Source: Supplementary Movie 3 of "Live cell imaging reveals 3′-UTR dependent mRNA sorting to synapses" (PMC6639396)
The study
The authors film reporter mRNAs in living cultured rat hippocampal neurons to test how the 3′-UTR of Rgs4 mRNA, neuronal activity and the RNA-binding protein Staufen2 affect mRNA behaviour in dendrites.

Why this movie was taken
It is part of the basic description of reporter mRNA granules in dendrites. It shows a dendrite of an untreated hippocampal neuron, 15 days in vitro, co-transfected with a LacZ reporter mRNA carrying MS2 stem-loops (32 or 128; not stated for this movie) plus the Rgs4 3′-UTR, and with the MS2 coat protein fused to GFP (tdMCP-GFP), which binds the stem-loops. GFP is the only channel, shown in inverted grey, so GFP-labelled granules are dark on a light background. Green and red arrowheads were added by the authors to point out granules. Single panel, spinning disk microscope, about 15.3 frames per second; the printed clock runs from 0 to 29.923 s. Playback is 2x real time. Scale bar 10 µm. The frames do not label which end of the dendrite is nearer the cell body.

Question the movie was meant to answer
Do individual reporter mRNA granules change position along the dendrite over about 30 s, and if so, which way and how far?

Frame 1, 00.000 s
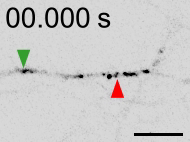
This neuron packages reporter mRNA into ribonucleoprotein granules and distributes them along a dendrite, a shaft too long for diffusion to supply efficiently. Each reporter carries MS2 stem-loops that bind tdMCP-GFP, so a GFP punctum marks one or more reporter RNAs, together with neuronal RNA-binding proteins recruited through the Rgs4 3′-UTR (Staufen2 binds there in other work [PMC8657808]) or other parts of the transcript. In other work, such granules ride microtubules with kinesin or dynein motors. Because dendritic microtubules have mixed polarity [PMC5746200], a granule can run either way, reverse, or pause, and pausing or anchoring could keep mRNA near synapses for local translation. The movie asks which of these behaviours individual granules show in 30 s without added stimulation.

At the start, the dendrite already holds many granules, spread unevenly over about 25 µm. Some are compact and intense; others merge into elongated patches, probably several granules too close to resolve. Faint GFP between them could be small particles or unbound coat protein. The authors mark a granule in an isolated cluster and a small, weak one between a large round granule and an elongated patch. A single frame cannot tell moving from anchored granules. The soma is not in view, but the authors' legend calls the first granule's movement anterograde and the second's retrograde, which would place the soma on the isolated cluster's side.

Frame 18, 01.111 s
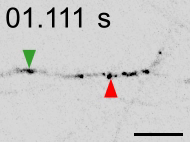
The neuron is moving two granules through the same dendrite in opposite directions, while most of its reporter mRNA stays put. The marked granule in the isolated cluster advances about 1 µm toward the crowded stretch at a steady pace, while the neighbouring compact granule does not shift, so the dendrite itself is not drifting. The small marked granule is tracked about 1.3 µm the other way, up to the large round granule. Its path is less certain because it becomes hard to separate from that granule and a weak punctum remains nearby.

Both average roughly 1 µm/s, which fits motor-driven travel on microtubules in other work. Steady directed displacement this large makes free diffusion of a granule unlikely. Opposite directions could come from kinesin and dynein, or from one motor type on oppositely oriented microtubules; the movie cannot separate these. The elongated patch also loosens into two clumps, so it holds several granules that can shift a little. The other granules are probably anchored or paused. Apparent contact with the round granule need not mean fusion, since passing granules would overlap too.

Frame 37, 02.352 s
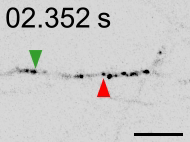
The granule in the isolated cluster keeps travelling toward the crowded stretch but loses speed: it covers about 1 µm in 1.2 s, at roughly 1.4 µm/s at first and about 0.5 µm/s in the second half. A second granule is left behind it and is now separate, so what looked like one patch held at least two granules, only one clearly moving. The compact granule ahead stays fixed. A motor-driven run could slow like this if opposing motors pull, or if the cargo meets an obstacle or a brief tether; the frames cannot distinguish these.

The other marked granule is now assigned to the far side of the large round granule. A weak punctum already sat there at the start of the interval and has since intensified, so the mobile granule has probably passed the large one and now overlaps this punctum. A focus change could also brighten it. The large granule stays put and distinct, so complete fusion with it is unlikely if the authors' track is right.

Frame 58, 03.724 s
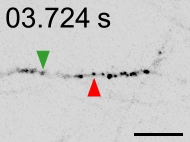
The neuron keeps both marked granules travelling toward each other, and each leaves a stationary punctum behind. The granule near the large round one separates cleanly from the punctum it had overlapped and covers about 1.9 µm at a nearly constant 1.5 to 1.6 µm/s, with no visible stop. The punctum it leaves stays in place, so the earlier brightening was probably overlap during passage, with no lasting merger.

The other granule emerges from its cluster and advances about 1.5 µm at roughly 1.1 µm/s, recovering from its slowdown. It is now weaker than the spot it came from, which also dims. That fits a mobile and a stationary granule that had been superimposed; splitting of one granule or a focus change could look similar.

Regaining speed in the same direction fits motors that stay engaged or quickly rebind after a brief obstacle or tether. Neighbouring granules only micrometres away barely move, so cytoplasmic flow is an unlikely cause; capture or motor attachment probably differs from granule to granule.

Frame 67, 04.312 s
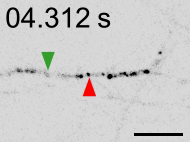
The neuron sustains both marked runs and now sends a third granule off as well. The marked granules continue toward each other without pausing, narrowing the gap between them from about 10.5 to 8.4 µm. The granule that passed the large round one advances about 1.1 µm at a nearly constant 1.9 µm/s and is now within 2 µm of a stationary compact granule. The other covers about 1 µm, speeding up from roughly 1.2 to 2 µm/s as it leaves its cluster. Such speed after the earlier slowdowns suggests that the motors can move these cargoes quickly and that brief local hindrance had held them back.

In the isolated cluster, an unmarked granule separates from the main group and moves about 1.1 µm the opposite way from the marked one that left, at roughly 1.9 µm/s. One site is therefore releasing cargo in both directions, which fits local capture and release better than permanent anchoring of everything there.

The marked granule leaving the cluster becomes faint and diffuse while the other marked one intensifies. Most likely they are moving through different depths of the dendrite, one out of focus and one into it; shedding or gaining RNA within half a second is less likely but not excluded. The large and compact granules remain in place, again arguing for selective transport.

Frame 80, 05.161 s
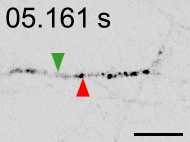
The neuron keeps both marked granules running toward each other, and the gap between them shrinks from about 8.4 to 5.1 µm. The better resolved granule covers about 1.3 µm at a steady 1.5 µm/s and reaches the stationary compact granule, meeting it along one flank until the two overlap. It does not slow measurably on arrival, and the small sideways offset suggests it is passing on a separate microtubule track; whether it passes or docks is not yet clear.

The other marked granule advances about 2 µm, speeding up from roughly 2 to 2.4 µm/s, but its signal is so close to background that this rests largely on the authors' track. It probably remains out of focus.

The unmarked granule that left the isolated cluster keeps going the opposite way, covering about 1.3 µm at roughly 1.5 µm/s and clearing the cluster's edge as a weak, spreading spot. Its steady direction over about 2.4 µm so far makes it a third motor-driven run, so transport is not limited to the two marked granules.

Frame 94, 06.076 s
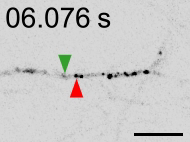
The dendrite lets one granule run past a stationary one without visible delay, resolving the earlier question of passing or docking. The better-tracked granule overlaps the compact granule, then emerges on its far side, covering about 1.3 µm at a steady 1.4 µm/s, while the compact granule keeps its place. A swap, in which the newcomer stops and the resident leaves, cannot be excluded while they overlap, but the unchanged pace makes passage more likely. The moving granule therefore probably stayed attached to its motors and had room to go around, so a parked granule need not block traffic.

The oncoming granule is tracked about 1.4 µm, fast at first (roughly 2 µm/s), then near 1 µm/s. It remains faint, although a weak punctum is recognisable at the end, so its speed is uncertain. The gap between the two has shrunk to about 2.4 µm; they have not met.

The unmarked granule from the isolated cluster moves on about another 1.1 µm and fades toward background, probably by leaving focus. Near the large round granule, a small unmarked granule that has peeled off the elongated patch shifts about 0.6 µm toward it, in fits and starts, so slower and interrupted movement also occurs here.

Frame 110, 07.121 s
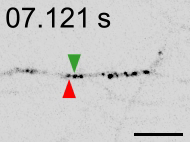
The dendrite now carries the two marked granules past each other in opposite directions. The granule that passed the compact one holds a steady 1.4 µm/s or so, covering about 1.5 µm. The oncoming granule covers about 2.4 µm, speeding up from roughly 1.9 to 2.7 µm/s. They overlap near 6.9 s, then separate to about 1.4 µm, with no measurable stop, so passing on separate tracks is likelier than fusion. They probably have independent motors and room to sidestep.

After the encounter, the formerly faint granule is intense and the other weaker. Two granules bouncing back would look similar, but their intensities began converging before they overlapped, which favours focus changes during passage. RNA exchange is possible but unproven.

A weak punctum stays between the pair and the compact granule, either a hidden resident or material shed by the departing granule. The oncoming granule is now reaching it, so overlap may add to its signal.

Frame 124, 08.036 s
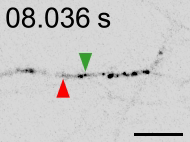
The dendrite lets the second marked granule run past the same stationary compact granule that the first one passed, now in the opposite direction. This granule covers about 2.3 µm at a steady 2.5 µm/s, merges optically with the compact granule near 7.6 s, then emerges on its far side, slightly offset, while the compact granule stays put. Two passages in opposite directions make it likely that the parked granule sits beside the tracks in use, rather than blocking them.

The emerging granule looks smaller than before. Focus is the simplest explanation, although a swap or transfer of RNA cannot be excluded while the two overlap. Only a faint shoulder remains beside the compact granule, so the earlier weak punctum contributed little of the intense signal, or has itself moved or gone out of focus.

The first granule continues toward the isolated cluster at about 1.3 µm/s but fades into a diffuse smear, probably leaving focus, so its position now depends largely on the authors' track. The pair have separated to about 4.6 µm, with no sign of lasting fusion.

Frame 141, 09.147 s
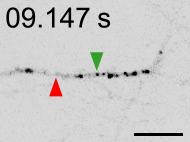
The dendrite keeps carrying the well-resolved granule away from the compact one, and a clean gap opens to about 3 µm. The compact granule stays put and keeps its strength, while the traveller remains a small, distinct punctum. Overlap during passage therefore remains the simplest reading, although a swap still cannot be excluded.

This granule covers about 2.4 µm, slowing from roughly 2.7 to 1.9 µm/s without stopping. It has now moved about 15 µm from its starting point with no visible reversal, which fits sustained one-way motor transport on microtubules. The slowdown could reflect extra drag or motor competition. Another stationary punctum lies about 1.3 µm ahead, just before the large round granule, but contact with it cannot explain the slowing yet.

The other marked granule is tracked about 1.4 µm toward the isolated cluster at a steady 1.3 µm/s. No distinct punctum is resolved from the faint dendritic signal, so its continued run rests largely on the authors' track.

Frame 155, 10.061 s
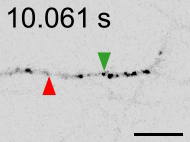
The neuron brings the well-resolved granule up to the small stationary punctum just before the large round granule, and the two become one unresolved spot. The traveller covers about 1.5 µm at roughly 1.7 µm/s, touches the punctum near 9.6 s, and overlaps it almost completely by the end. It shows no clear braking before contact, so the earlier slowdown was not the start of a stop. Passage, as at the compact granule, is the precedent, but docking or fusion remains possible until something emerges on the far side. The large round granule, about 1.3 µm ahead, stays separate and in place.

The other marked granule is tracked about 1.4 µm toward the isolated cluster, speeding up from roughly 1.3 to 1.8 µm/s. A faint punctum becomes recognisable at its marked position by the end, which gives the authors' track some support and fits a cargo still on its motors that had been largely out of focus. It remains about 4.4 µm from the cluster.

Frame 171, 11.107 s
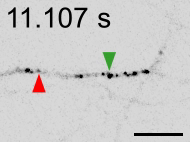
The neuron's better-resolved granule leaves the small stationary punctum and reaches the large round granule, so the previous overlap was probably another passage. The punctum stays in place and weakens as signal appears between it and the large granule, as expected when superimposed cargoes separate; a focus change could contribute. The traveller covers about 1.1 µm at a steady 1 µm/s, slower than before but without a visible stop. Drag in this crowded stretch or motor competition could explain the slowdown. The traveller now overlaps the large granule along one flank, and whether it passes or docks is unresolved.

The other marked granule becomes a clearer, though weak, punctum, supporting the authors' track, which advances about 2.1 µm at 2 µm/s. The punctum initially lies ahead of its marker, so its true speed was probably lower. It remains about 2.3 µm from the isolated cluster's main granule. A small neighbour now stands out beside that main granule, showing that the cluster contains more than one granule.

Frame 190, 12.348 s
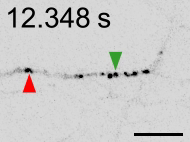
The dendrite delivers both marked granules to opposite ends of the stretch they have crossed, each arriving near the other's starting site. The better-resolved granule slips past the large round granule, which keeps its place, and covers about 1.2 µm at a steady 1 µm/s. It now coincides with the small punctum already sitting on the far side, where the spot has grown larger and more intense, as expected if two cargoes overlap. This favours passage of the large granule over docking there.

The other granule travels about 1.9 µm into the isolated cluster, slowing modestly from roughly 1.7 to 1.2 µm/s. It first meets the small neighbour, then merges optically with the main granule, leaving a short shoulder. The slowing could reflect crowding or the start of capture, but earlier overlaps ended in separation. Neither arrival therefore yet shows stopping, anchoring or fusion. Selective motor transport between relatively stationary granules remains the best explanation.

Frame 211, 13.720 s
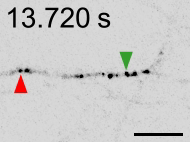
The neuron keeps both granules on their motors, and the arrivals noted last time prove to be further passages. The granule that entered the isolated cluster overlaps its main granule, elongates that spot, then emerges on the far side as a separate, smaller punctum. It covers about 1.8 µm at a steady 1.3 µm/s, so its slight slowing on entry was not the start of capture. The main granule stays in place, now about 1.3 µm behind, and lasting fusion is unlikely; a swap while they overlapped remains possible.

The other granule separates from the small punctum beyond the large round one, leaving a weak signal there, as expected if two cargoes had overlapped. It crosses about 2.2 µm at 1.6 µm/s, recovering from roughly 1 µm/s, so the earlier slowing was probably local drag or motor competition. It now merges with the near end of the elongated patch, where passage or docking is unresolved.

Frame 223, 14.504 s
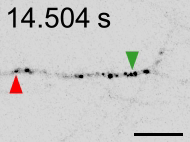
The dendrite keeps both granules moving, so neither has docked where it last overlapped a resident. The granule entering the elongated patch advances about 1.2 µm at a steady 1.6 µm/s, with no braking in the crowd. A small punctum stays behind at the near end, and the patch now resolves into several spots. This supports the idea that the patch is several neighbouring granules, with the traveller threading between or over them. It is now approaching the patch's far member, and which spot is the traveller rests partly on the authors' track.

The other granule runs on past the isolated cluster, covering about 0.9 µm at 1.2 µm/s, and is now about 2.2 µm beyond the main granule. It weakens toward the end, probably by leaving focus. The main granule stays in place with its small neighbour still visible as a shoulder, so the passage did not visibly carry either resident along. Motor attachment therefore appears specific to each granule.

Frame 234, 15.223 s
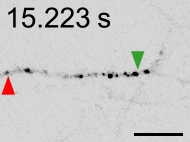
The dendrite still moves both granules without an evident stop. The granule in the elongated patch advances about 1.2 µm at a steady 1.6 µm/s and now overlaps the patch's far member. That spot enlarges and becomes lopsided while the small spot beside it disappears, as expected if the traveller has moved onto a resident. The two nearer puncta stay behind, so the patch does behave as separate granules rather than one long assembly. The authors' marker already sits slightly ahead of the merged spot, but nothing has emerged, so passage, docking and fusion remain open. The next resident lies roughly 2 µm farther on.

The other granule pulls away from the isolated cluster, covering about 1.9 µm and speeding up from roughly 1 to 3 µm/s. It has become a weak, diffuse punctum, most likely out of focus. Acceleration on leaving the cluster fits release from local drag or motor competition, though the cluster's main granule again stays put.

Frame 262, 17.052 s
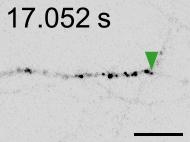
The dendrite has now carried one granule across the whole chain of residents, about 26 µm from its starting point in 17 s, roughly 1.5 µm/s on average with no visible reversal. This granule leaves the elongated patch's far member as a small, distinct punctum, which resolves the last overlap as probable passage. It then merges with the next resident near 16.1 s and emerges along its lower flank by 17.1 s. It covers about 2.8 µm at a steady 1.6 µm/s while both residents stay put, so neither encounter measurably slows its motors. A swap during overlap remains possible. Beyond lies only faint signal, including a side process, so its route is open.

The other granule runs on out of the field near 15.7 s at roughly 3 µm/s, its fastest stretch, though it is faint. Its fate is unknown. In the same direction, a weak unmarked granule between the large round and compact granules covers about 1.7 µm, so traffic that way continues after the marked granule has gone.

The isolated cluster's main granule looks slightly dimmer and less compact but does not travel. The cluster's summed signal is unchanged, so focus or small internal shifts are likelier than loss of RNA.

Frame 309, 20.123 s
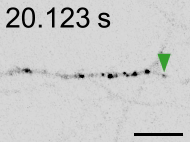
The dendrite carries the marked granule beyond the last resident and along a faint continuation of the shaft, but the run now slows almost to a stop. The granule separates cleanly, confirming that it did not remain attached to that resident. It covers about 2.6 µm, at roughly 1 µm/s until 19.1 s, then 0.6 and finally below 0.2 µm/s. No resident is resolved at this spot, so collision with a labelled granule is an unlikely cause. A brief tether, motor detachment or opposing motors could explain the slowdown; half a second is too short to call it anchoring.

The granule took the straight route rather than the side process, which probably reflects the microtubule track it was riding. It also fades as it slows, most likely leaving focus, though bleaching or RNA loss is possible.

The residents keep their places. The isolated cluster changes shape a little from moment to moment while its peak and summed signal stay level, which fits several overlapping granules shifting slightly or drifting in and out of focus.

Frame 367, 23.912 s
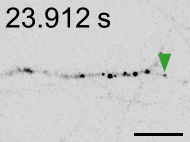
The dendrite now holds the formerly mobile granule in place: for 3.8 s it stays within about 0.1 µm of one spot, roughly 3.5 µm beyond the last resident, after averaging about 1.5 µm/s over most of its run. The slowdown was therefore the start of a real pause. A granule that had simply fallen off its motors would probably wander more than this, so a tether is likely, or motors still bound to the microtubule but stalled or balanced by opposing motors. Because it can switch from fast travel to rest away from any resolved neighbour, the stationary granules may be cargoes in the same paused state, though a few seconds cannot establish long-term anchoring.

The granule sharpens and regains signal while parked, so its earlier fading was probably a focus change rather than bleaching or RNA loss. The isolated cluster again becomes weaker and elongated without travelling, which fits fluctuating focus or small shifts among its overlapping granules.

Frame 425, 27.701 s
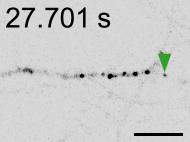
The dendrite starts one more run while the formerly mobile granule stays parked. A small unmarked granule that had sat against the far member of the elongated patch slides past it, crosses the gap as a weak punctum and merges with the last resident near 25.3 s. It covers about 2.4 µm in this interval at roughly 1.5 µm/s, in the same direction the parked granule took, and nothing has emerged beyond that resident by the end. A resident can therefore leave its neighbours abruptly, which fits parked granules being in a reversible, motor-competent state. Whether it has docked or is only overlapping is not resolved.

The parked granule stays within about 0.1 µm of the same spot for another 3.8 s, so its pause has lasted over 7 s, with no restart or reversal. That strengthens the case for a tether or stalled, still-bound motors over a free granule, which would probably drift. The reason for stopping is not visible; a nearby synapse or a local cytoskeletal obstacle is only a guess, since neither is labelled.

The large residents hold their places. The isolated cluster stays elongated and weak while the compact granule remains sharp and intense. A focus shift of the whole field is therefore unlikely; local bending of the dendrite out of focus, or rearrangement among the cluster's granules, fits better.

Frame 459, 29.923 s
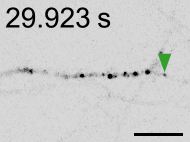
The dendrite keeps the formerly mobile granule parked to the end of the movie: it stays within about 0.1 µm of its spot for another 2.2 s, so the pause now lasts nearly 10 s. It still fits a tether or stalled, bound motors, but the recording ends before showing whether the stop is lasting anchoring or a long pause.

Most residents also hold their places, with no new long run. The near member of the elongated patch makes a brief excursion, moving about 0.35 µm toward the large round granule and returning within about 1 s while its neighbours stay still, as a loosely tethered granule or one pulled by opposing motors might. The isolated cluster remains weak and breaks into several faint spots without travelling, consistent with several granules under fluctuating focus.

Over 30 s without added stimulation, this dendrite therefore moved two granules far and several others by 1 to 4 µm, while most stayed put. One is tracked about 29 µm before stopping, the other more than 20 µm the opposite way before leaving view. Neither visibly reversed. Selective motor attachment is the likeliest basis, but the movie identifies neither the motors nor the contribution of the Rgs4 3′-UTR.

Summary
The neuron packages reporter mRNA into granules, reported by tdMCP-GFP bound to the stem-loops, and keeps most of them nearly stationary while carrying two long distances and several others a few micrometres. From the start, two marked granules travel toward each other through the same dendrite, one with a brief slowdown, at roughly 1.5 µm/s on average. They cross near 6.9 s and separate. Each also overlaps several resident granules and is tracked out the far side, while the residents keep their places. One leaves view near 15.7 s. The other passes the last resident after 17 s, slows almost to a stop by 20 s and stays within about 0.1 µm until 29.9 s. Unmarked granules move too: one leaves the isolated cluster the opposite way to the marked one (about 3.5 s onward, roughly 4 µm), and one leaves the elongated patch's far member for the last resident (23.6 to 25.5 s, about 3 µm).

Directed runs this long among unmoved neighbours fit selective motor transport on microtubules, as known from other work; free diffusion or cytoplasmic flow fits poorly. The parked granule is probably tethered or held by stalled motors. Such pausing could keep mRNA near sites of local translation, but the movie shows neither motors, synapses nor translation.

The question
Yes, some granules change position, and they move both ways along the dendrite. One is tracked about 29 µm from the isolated cluster, through the crowded stretch and beyond it (0, 5.161, 10.061, 15.223 and 29.923 s). The other covers about 22 µm the opposite way by 15.223 s, then leaves view, so its full run is unknown. At least two unmarked granules run 3 to 4 µm, one each way, and weaker ones shift 1 to 3 µm. Most others shift only a few tenths of a micrometre.

The answer is clear for movement and distance. For direction, the authors' legend calls the run from the isolated cluster anterograde and the opposite run retrograde; the soma is out of view, so the frames alone cannot confirm this. Because dendritic microtubules have mixed polarity [PMC5746200], neither direction identifies the motor. Identity rests partly on the authors' tracks, especially during faint stretches (5.161 and 10.061 s) and overlaps. One dendrite cannot give the mobile fraction or show what the Rgs4 3′-UTR contributes.

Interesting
First, the travellers pass residents and each other, usually without stopping. Parked granules may sit beside the tracks in use, and granules may resist fusion. Passage is likely, but swaps or RNA exchange during overlap remain possible. Photoconverting one granule, or labelling two reporters with different coat proteins, would test this.

Second, a fast granule stops for nearly 10 s where no labelled resident is resolved. It could mark local capture, perhaps near a synapse, or a stalled motor; the legends of the authors' other movies describe granules moving to PSD-95 clusters, but none is labelled here. The pause is certain; its cause is a guess. Imaging with postsynaptic and microtubule markers for minutes, then perturbing motors or actin, would separate these.

Third, clusters release individual granules. The isolated cluster sends out granules in both directions within a few seconds, and late in the movie a granule resting against the elongated patch's far member sets off and stops being resolved at the next resident. Stationary granules may therefore be paused, motor-competent cargo rather than permanently anchored. The departures are clear; less certain is why the isolated cluster later becomes diffuse, since its summed signal hardly changes and focus fluctuates. Fast volumetric imaging with single-molecule RNA counting would test it.

